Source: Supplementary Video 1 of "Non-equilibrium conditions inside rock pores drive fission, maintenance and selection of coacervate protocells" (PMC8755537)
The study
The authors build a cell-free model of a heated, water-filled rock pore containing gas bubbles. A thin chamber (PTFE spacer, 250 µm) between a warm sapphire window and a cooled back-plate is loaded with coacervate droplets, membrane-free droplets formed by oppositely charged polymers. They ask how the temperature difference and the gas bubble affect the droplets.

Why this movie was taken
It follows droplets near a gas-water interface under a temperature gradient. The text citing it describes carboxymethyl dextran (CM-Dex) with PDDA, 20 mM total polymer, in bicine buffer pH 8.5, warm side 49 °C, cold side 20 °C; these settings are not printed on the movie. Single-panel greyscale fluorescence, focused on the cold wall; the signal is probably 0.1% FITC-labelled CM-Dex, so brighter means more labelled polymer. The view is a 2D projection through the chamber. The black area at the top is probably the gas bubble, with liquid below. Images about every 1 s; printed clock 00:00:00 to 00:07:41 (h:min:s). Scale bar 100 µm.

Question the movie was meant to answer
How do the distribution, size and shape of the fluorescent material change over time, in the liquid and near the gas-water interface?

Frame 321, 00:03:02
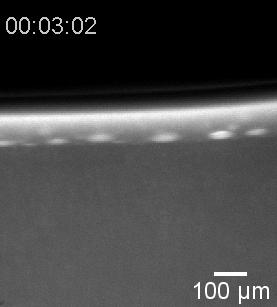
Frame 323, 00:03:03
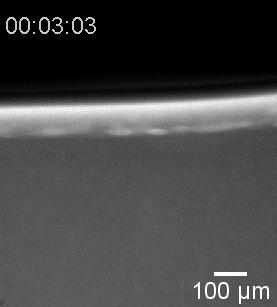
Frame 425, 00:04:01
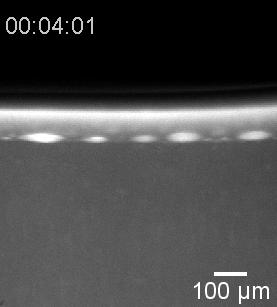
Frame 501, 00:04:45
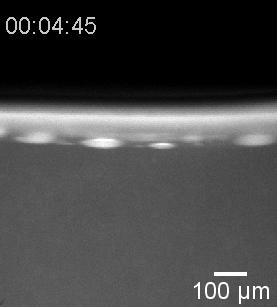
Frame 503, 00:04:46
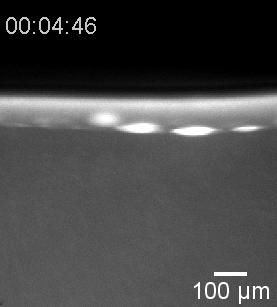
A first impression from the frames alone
The boundary follows a sawtooth: slow gas advance reset by abrupt, nearly evenly timed retreats, possibly condensed water rejoining the pool. Seen: until about 03:02 the gas mostly advances. After that its mean position changes little, and slow advances are cut by fast, field-wide retreats at 03:03, 04:46 and 06:43. The intervals are about 103 and 117 s. Known: water evaporated on the warm side of a heated pore can recondense on the cold wall, and drops that grow there can merge with the pool. Inference: each retreat may be a grown condensate drop joining the liquid, so the interface works as a relaxation oscillator of slow drying and sudden rewetting. The notes offered gas contraction or a shift of the bubble or view, and rejected gradual recondensation, but did not consider sudden return of condensate. Such a cycle would jolt, dilute and shear droplets repeatedly. Three events are too few to prove periodicity.

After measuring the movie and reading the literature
Condensed water probably refills the drying pore
The water edge in a heated chamber slowly recedes and several times jumps back, most likely because condensed drops rejoin the water as the paper already describes; the jumps are uneven in size and timing.

Two tests come first because they limit the claim. A fixed wall mark, needed to exclude a view shift in this movie, could not be found: bulk texture gave no usable match. And the dark plume expected when dye-free water enters follows only 2 of 3 large returns and 4 of 11 listed returns, no better than p = 0.08 and 0.10 against shifted event times.

What is seen: the water edge recedes as the gas area grows, then is thrown back across the whole field. All 3 named retreats are real, about 37, 52 and 25 um at 3:03, 4:46 and 6:43, against a step noise of 0.6 px (about 2 um). Even timing is not seen. Counting all detected returns gives 11, 7-66 s apart, with a coefficient of variation of 0.78, though the smallest are near tracker noise.

What is inferred: that condensed drops rejoin the pool. In this movie dark water enters from the right after 126, 285 and 403 s and from the left after 390 s, but 3:03 has no plume and no drop is visible in the gas. The merging site would lie outside the view.

The stronger evidence comes from the other movies, all 3 of which show abrupt returns with dark plumes. In Supplementary Video 2 a drop outline disappears in the frame in which the edge jumps, while another outline stays within 2 px. In Supplementary Video 3 fixed marks move 0-1 px. These exclude a view shift there, and support the same cause here by analogy only. I put condensate return at about 0.85 for the large returns and 0.55 for the small ones, where the droplet row often shifts almost rigidly and a view or bubble shift remains possible.

The paper already gives this cycle. It says evaporation lowers the interface and falling condensate raises it, draws a slow fall and one-second rise in Fig. 1, and labels precipitation in Supplementary Figs 6 and 7. It also says the gradient tunes the size and frequency of precipitations, close to the reader's proposed test. PMC10023712 describes the same dew cycle with RNA. Only a boundary trace for this movie is missing from print, and the one new claim, even timing, fails. Score low.

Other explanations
1. Stage or view shift: about 5% for the large returns, about 20% for the small ones. The test that would settle it, a fixed wall mark in this movie, could not be run: bulk correlation was uninformative (r about 0.17 for real pairs, although a synthetic shift was recovered at 0.92), and zero-shift pattern matches may be camera pixels. Against it for the large ones: row and rim move differently (3:03 dx -10 px, r 0.70, rim dy -8; 4:45 r 0.33) and images are blurred or deformed. For it in the small ones: the droplet row shifts almost rigidly by 19-42 px (r 0.92-0.97 at several) and most have no plume. The authors re-oriented the microscope in another recording (Supp. Fig. 7).
2. Gas contraction or bubble slip along a pinned line: about 10% for the large, about 25% for the small. Explains jumps without plumes, such as 3:03; not the plumes.
3. Pump or refilling disturbance: about 1%; no evidence.
4. Fixed-period oscillator: about 5%; CV 0.78 over 11 returns.

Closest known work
PMC8755537 (source, opened): states the same cycle and rise and fall of the interface; differs only in not tracking it in this movie. This is the nearest.
PMC10023712 (opened): similar heated air-water chamber with evaporation, cold-side dew and precipitation into the bulk driving salt and pH oscillations; RNA rather than coacervates.
Ianeselli, Mast and Braun 2019 (Angew. Chem.) and Ianeselli 2022 (Nat. Phys.): cited there as prior descriptions; not found in searches and not opened.
Left as new: only the sizes and uneven timing of the returns in one movie.

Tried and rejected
Bulk correlation for a view shift: uninformative despite a working synthetic control. Fixed-pattern match: may be camera pixels. Condensate drop in the brightened gas side: none visible. First edge tracker locked onto clock and droplets; replaced. Even timing: rejected over 11 returns. Plume-return link by circular shift: p = 0.10 (4 of 11) and 0.08 (2 of 3), not significant.

